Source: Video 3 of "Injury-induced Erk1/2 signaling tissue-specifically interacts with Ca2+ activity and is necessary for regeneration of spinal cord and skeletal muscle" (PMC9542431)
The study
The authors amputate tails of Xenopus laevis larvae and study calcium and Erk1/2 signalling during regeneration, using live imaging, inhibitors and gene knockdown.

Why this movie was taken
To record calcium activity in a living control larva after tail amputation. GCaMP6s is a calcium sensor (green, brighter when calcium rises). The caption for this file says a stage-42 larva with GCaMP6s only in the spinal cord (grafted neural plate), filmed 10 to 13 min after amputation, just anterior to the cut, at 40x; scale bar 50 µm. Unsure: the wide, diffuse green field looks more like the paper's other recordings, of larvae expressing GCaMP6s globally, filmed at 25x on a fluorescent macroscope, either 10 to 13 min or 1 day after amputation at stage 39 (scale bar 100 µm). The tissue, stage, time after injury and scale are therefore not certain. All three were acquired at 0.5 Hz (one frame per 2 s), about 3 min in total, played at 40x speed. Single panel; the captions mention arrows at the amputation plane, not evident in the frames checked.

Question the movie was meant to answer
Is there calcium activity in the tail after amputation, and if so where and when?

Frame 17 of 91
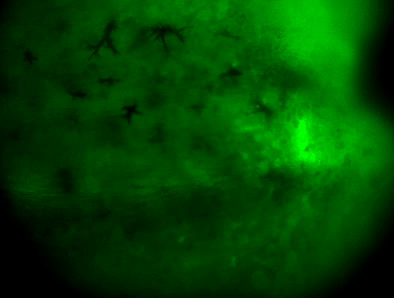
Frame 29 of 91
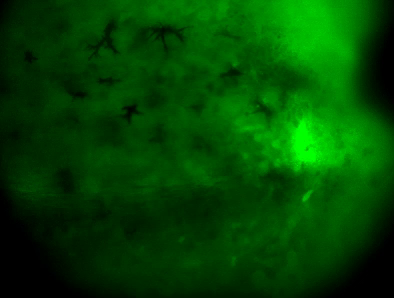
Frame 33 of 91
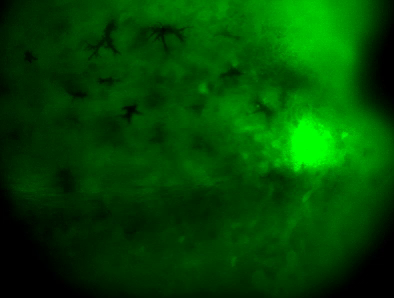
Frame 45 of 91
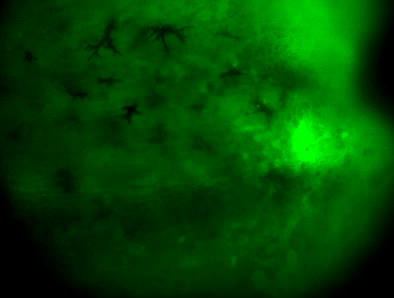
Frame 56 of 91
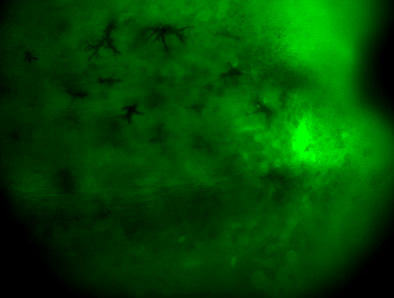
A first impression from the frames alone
A whole patch of stump tissue makes one minute-long calcium transient, unlike the single-cell flashes around it. Seen: the patch core brightens gradually to frame 29. The saturated area then expands mainly distally to fill a compact, roughly round area by frames 33-37, shrinks through frames 42-47, and is back to an anterior strip by frames 55-56. Melanophores and steady rounded cells keep their positions, so drift is unlikely. Inference: rising in about 10 s and recovering in about 40 s, with a fairly sharp limit, fits a group of coupled cells or one tissue compartment (spinal cord end, notochord tip or wound epidermis) that crosses a threshold. Established: gap junctions and ATP can synchronise calcium in wounded epithelia. The core already sits above its surroundings in frame 1, so this is a surge on a possibly raised baseline. Caveat: saturation and scatter could turn a simultaneous rise into an apparent outward spread.

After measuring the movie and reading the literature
Minute-long calcium surge across a regenerating tail bud
Once in a three-minute film of one frog tadpole tail, most likely a day after cutting, a patch of tissue about 100 µm wide near the old cut lit up with calcium for about a minute, far larger than the single-cell flashes around it, although the clipped, blurred image cannot show which cells took part.

This rests on one event in one larva. Raw data, sectioning, tissue markers, coupling blockers, uncut tails and a second 1-day larva are all unavailable, so cell number, tissue and mechanism are untested.

After amputation, tadpole tail cells flash with calcium one by one. Here one event is of another order. Over frames 27-54, about 56 s, a patch near the rounded tail end brightens. It is 1 of 43 events: its peak area is 3045 pixels and the other 42 stay at or below 192. The ranking survives four thresholds. It rises in 10-12 s and is half recovered by frames 44-48. Landmarks shift by at most 0.02 pixel, and background and fin do not surge. The first reader's return to an anterior strip is right for the saturated area, but the distal rim keeps 0.41 of its rise at frames 54-56.

Where and when? The deposited Video 2 shows only a cord-like band, and undoing the stated reductions puts the present file on Video 1's camera format. Its notch and rounded bud match the 24-h control of Fig. S1A, not a fresh straight cut. I infer a globally labelled larva at one day, and a patch about 100 µm across at the bud base. Active Erk1/2 occupies a similar place in other animals; that match is by eye.

Is it a group of cells? Probably. Never-clipped pixels further from the core lag by about 0.6 frame on both sides; a simulated single source gives at most about 0.2, and none of four single-cell flashes shows an outward lag. Hot spots move outwards from frame 29 to 33. Against this, one component explains 97.6% of the rim signal, the increment centroid hardly moves, and the core is clipped. Much of the visible spread is thus threshold and scatter, and a single large deep cell with an internal wave is not excluded. Contraction, which the authors say raises signal for 30-60 s, is unlikely without motion.

Neither other movie repeats it: the acute one has none among 19 events, the cord movie is not comparable. The paper counts transients in the 1-day regenerate (Fig. 6D) but does not describe or plot this surge. Local multicellular spikes and intercellular waves are known in fly discs (PMC5317010; PMC4980486) and in fresh wounds. What is left as new is one such event in a vertebrate tail bud. More 1-day larvae filmed without saturation, with sectioning and gap-junction block, would decide it.

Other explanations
1. One large or deep bright cell with scatter and clipping, possibly with a slow wave inside it: about 0.25. For: 97.6% single component, amplitude falls smoothly to about x=360. Against: a source with a single time course is rejected by the delay test; hot spots shift about 16 px, about 35 µm. A deep cell with internal spread is not excluded.
2. Several neighbouring cells firing independently, by chance together: about 0.05. For: cells at (134,345) and (168,296) start at frames 29-30 and add to the patch edge; uneven distal recovery. Against: the patch fills continuously.
3. Muscle contraction response (Methods: rises lasting 30-60 s, removed from analysis): about 0.03. The duration fits; but shift is <=0.02 px and regenerated muscle is plotted only from 2 days (Fig. S2E).
4. Focus, drift or lamp change: about 0.02. A slow brightening does exist (dorsal fin 168 to 204), but it is monotonic.

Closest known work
Nearest in tissue: PMC9542431 (opened; source paper) - counts calcium transients in the 1-day regenerate; no patch-wide surge described.
Nearest in kind: PMC5317010 (opened, passages) - Drosophila discs with spikes confined to local domains of neighbouring cells and gap-junction-dependent waves; insect epithelium.
PMC4980486 (opened, passages) - slow InsP3R/Inx2-dependent waves after mechanical stress in wing discs; knockdown impairs recovery.
PMC3629559 (opened, passages) - instantaneous wound flash through gap junctions in fly embryo epidermis; immediate, not a day later.
PMC9450890 (abstract only, not opened) - multicellular versus single-cell oscillations in fly gut.
Left as new: a single patch-wide, minute-long event in a vertebrate tail bud, probably at 1 day. All ten searches (titles and abstracts only) returned no such report, which does not prove absence.

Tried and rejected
Movement and focus: rejected by registration. Spliced or repeated frames: only a two-frame compression rhythm. Clipping as the whole cause of the spread: tested with never-clipped pixels, a simulated single source, three gammas and four single-cell controls; a small real delay remains. The simulation used independent pixel noise, so its limits may be somewhat narrow. One control, an elongated spindle cell, shows an earlier outer signal (25.6 to 24.7), which shows that shape alone can shift timing by about 1 frame, though in the opposite direction. Half-rise in clipped pixels: rejected as biased. First ROIs were partly off the core. Event areas between movies: only a rough comparison. A cell at (88,204), about 115 px away, also starts at frame 30: one coincidence, not evidence of coupling.

